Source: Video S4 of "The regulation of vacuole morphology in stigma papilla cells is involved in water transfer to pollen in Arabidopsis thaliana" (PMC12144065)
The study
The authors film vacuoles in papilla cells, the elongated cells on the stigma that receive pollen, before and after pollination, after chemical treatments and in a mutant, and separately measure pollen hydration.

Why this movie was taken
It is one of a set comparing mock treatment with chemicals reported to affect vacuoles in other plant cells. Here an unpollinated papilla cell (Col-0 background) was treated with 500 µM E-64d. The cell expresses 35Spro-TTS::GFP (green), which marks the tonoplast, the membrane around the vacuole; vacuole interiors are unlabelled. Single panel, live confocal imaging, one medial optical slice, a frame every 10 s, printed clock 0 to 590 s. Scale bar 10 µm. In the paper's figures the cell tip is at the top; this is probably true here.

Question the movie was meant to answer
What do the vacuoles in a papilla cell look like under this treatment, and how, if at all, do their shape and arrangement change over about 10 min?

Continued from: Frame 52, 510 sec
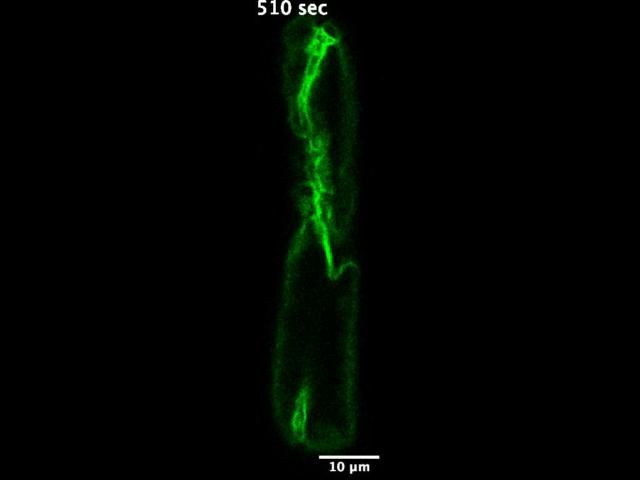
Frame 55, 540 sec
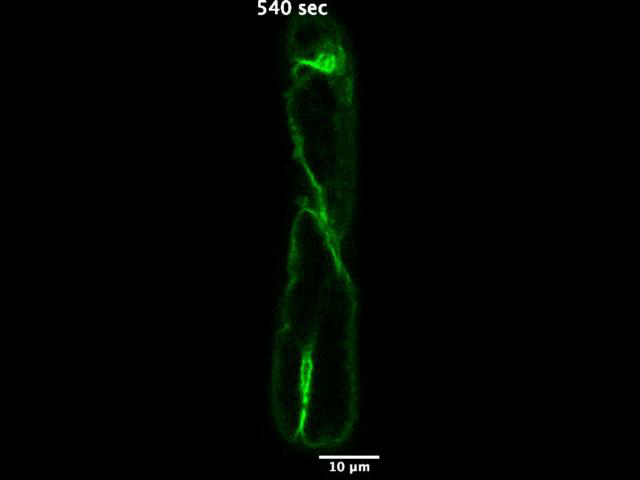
The tonoplast now forms a smooth oblique boundary between the tip and lower lumens as mid-cell folds spread out. By 520 s the folds align into a stack of parallel membranes. The stack thins toward the opposite flank, and by 540 s one sheet arches over the lower lumen and meets the tip lumen's lining, which strengthens the case for a real partition here. The dark wedge between them, holding a small ring, could be cytoplasm or another compartment.

The apical strand shifts against the first flank by 520-530 s, so its course through the tip lumen was brief. Its folds spread into an arch, then a cross-sheet with a looped knot about 4 µm farther basally, leaving an apical chamber above. Streaming probably pulled them, though the changing apical outline suggests some focus shift; fission is not shown.

The basal finger lengthens steadily from about 9 to 15 µm, roughly 0.2 µm/s, while staying anchored. That fits cytoplasm extending along a cable, probably actin, or a sheet turning edge-on.

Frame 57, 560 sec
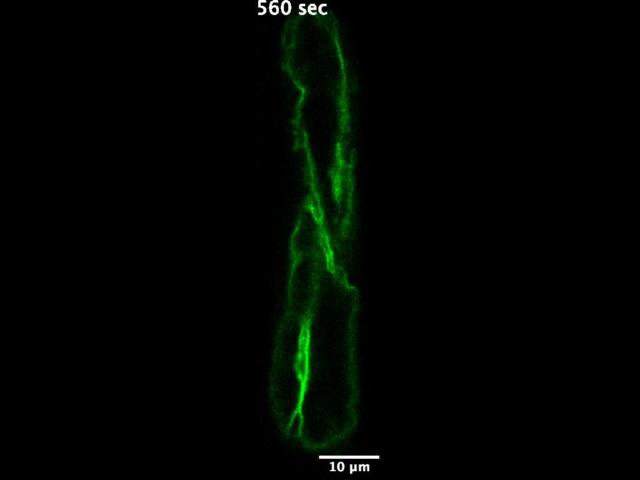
The tonoplast partition below the apex is only brief, while the basal finger becomes part of a septum along the lower lumen. By 550 s the looped knot packs down, and its sheet pulls into a taut bridge between the flanks, about 2-3 µm farther basally. By 560 s the bridge is gone, leaving a kink in one flank's lining where it may have been attached. Folds on the other flank gather farther basally, so streaming probably carried membrane there as the bridge slipped or tilted away; it need not have ruptured, and fusion is not shown.

At mid-cell, bunched folds stretch into an oblique band about 20 µm long, so the boundary between tip and lower lumens persists while changing shape.

The finger flares at 550 s, then reopens as narrow loops, with a fainter sheet continuing to the mid-cell boundary. Its forked base spreads into the basal lining, as expected for a cytoplasmic strand or sheet. My "finger" was therefore probably the brightest part of a longer septum.

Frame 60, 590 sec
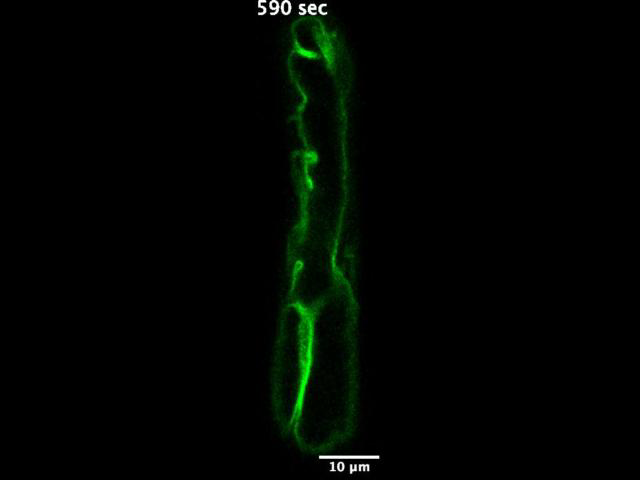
The oblique tonoplast partition at mid-cell opens, and the boundary between the tip and lower lumens reforms farther basally. The band is taut at 570 s, has a gap by 580 s, and by 590 s lies as separate linings on the two flanks, with small looped folds on the kinked one. The boundary I called persistent was therefore temporary; its sheet probably slipped apart or tilted away, and fusion is not shown.

The lengthwise septum extends about 7 µm tipward by 580 s, then flares at 590 s into a funnel reaching both flanks, faintly on one side. The haze inside fits cytoplasm or a face-on sheet. Folds opposite the kinked flank travel basally and thin out, consistent with streaming. At the apex, a curved cross-sheet encloses a chamber about 4 µm wide, so apical partitions recur.

Over 10 min under E-64d, large lumens coexist with folds and septa remodelled within seconds. The study's mock-treated cell shows the same kinds of rings, compact folds, long fingers and apical cross-sheets, also changing within 10 s, so none of these can be put down to E-64d from this cell.

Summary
A papilla cell's vacuoles hold much of the water and solutes behind its turgor, and the tonoplast is a pliable boundary that moving cytoplasm can fold. In this unpollinated, E-64d-treated cell, large lumens lay toward the tip and base throughout, while the membranes between and beside them were rearranged within 10 s intervals. The crowded mid-cell zone at 0 s cleared by 40 s. Folds then stacked along one flank, small loops crowded the base at 80 s, and a strand crossing the lower lumen collapsed into a compact body by 150 s. From about 200 to 330 s the base became simpler and the whole cell quieter: change between frames fell from about 39% of the signal in the first minute to 23% at 240-300 s, then rose to about 50% in the last two minutes. Some structures outlasted this fast turnover, including finger-like membranes near one flank (about 80-350 s, finally rounding into rings), a faint sheet in the tip lumen (90 to about 230 s) and one across the lower lumen (about 200-310 s). A long septum formed by 390 s, a rounded bulb by 430 s, and a mid-cell boundary came and went until 590 s. Several trackable folds moved at roughly 0.1-0.4 µm/s, plausible for actin-myosin streaming. Streaming has been filmed around the large vacuole of papillae (PMC12137461), but actin was not labelled here. Some changes may be sheets tilting through the optical slice. Neither fusion nor fission was demonstrated.

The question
The movie clearly describes this cell: large lumens coexist with stacked sheets, small loops, bulb-like folds and septa, and their arrangement changes over 590 s, fast at first, slowly in the middle and fast again at the end. The frames at 0, 80, 150, 270, 430 and 590 s show this best. E-64d did not stop remodelling. The study's mock movie, identified by file order, gives no sign that E-64d created these forms: the mock cell also has rings about 4 µm across, compact bright folds, fingers longer than 15 µm and sheets cutting off an apical chamber. Its mean change between frames was the same (about 36% in both at matched scale), and it too had a quiet spell, at about 120-240 s. The mock cell's lower half looked hazier and more finely divided than this cell's large lower lumen, but that may be cell-to-cell variation. One cell per treatment cannot exclude a modest effect, and one slice cannot count separate vacuoles.

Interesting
First, compact bright bodies repeatedly opened into loops (150-180 s, 350-390 s, 430-440 s). They are probably reversible stores of folded tonoplast rather than E-64d inclusions; I am fairly confident for those that opened. Bulbs in other Arabidopsis cells are folded tonoplast, 1-10 µm across and brighter because membranes are layered (PMC4411111), and vesicles that accumulate with E-64d in sugar-starved root cells lack tonoplast proteins (PMC6901504), so a TTS-GFP body is a poor match for them. By the same reasoning this marker could miss such vesicles. A lumen dye, an autophagy marker and fast z-stacks would test this.

Second, partitions recurred near the same sites: the apex (90, 460, 540-550 and 590 s), mid-cell, the base and lengthwise along one flank. Cytoplasmic strands may be anchored there by actin or by the nucleus. Confidence is moderate for recurrence, low for the cause. Co-imaging actin and nuclear markers, then applying latrunculin B, would test it.

Third, the quiet spell in both this cell and the mock cell suggests that streaming waxes and wanes over minutes, or that folds drift out of the slice: total signal here fell by about half by 300 s, more than the steady lining's dimming of roughly a third, and later partly recovered. Confidence is low; z-stacks with an organelle marker for streaming would separate these.

Fourth, the tip lumen looks narrower at 590 s, about 7 µm against roughly 10 µm at 0 s, with one lining kinked inward. Cytoplasm may have moved tipward, or the vacuole may have lost volume; a focus shift is also possible, so confidence is low. Three-dimensional imaging with plasma membrane and cytoplasm markers would separate these.

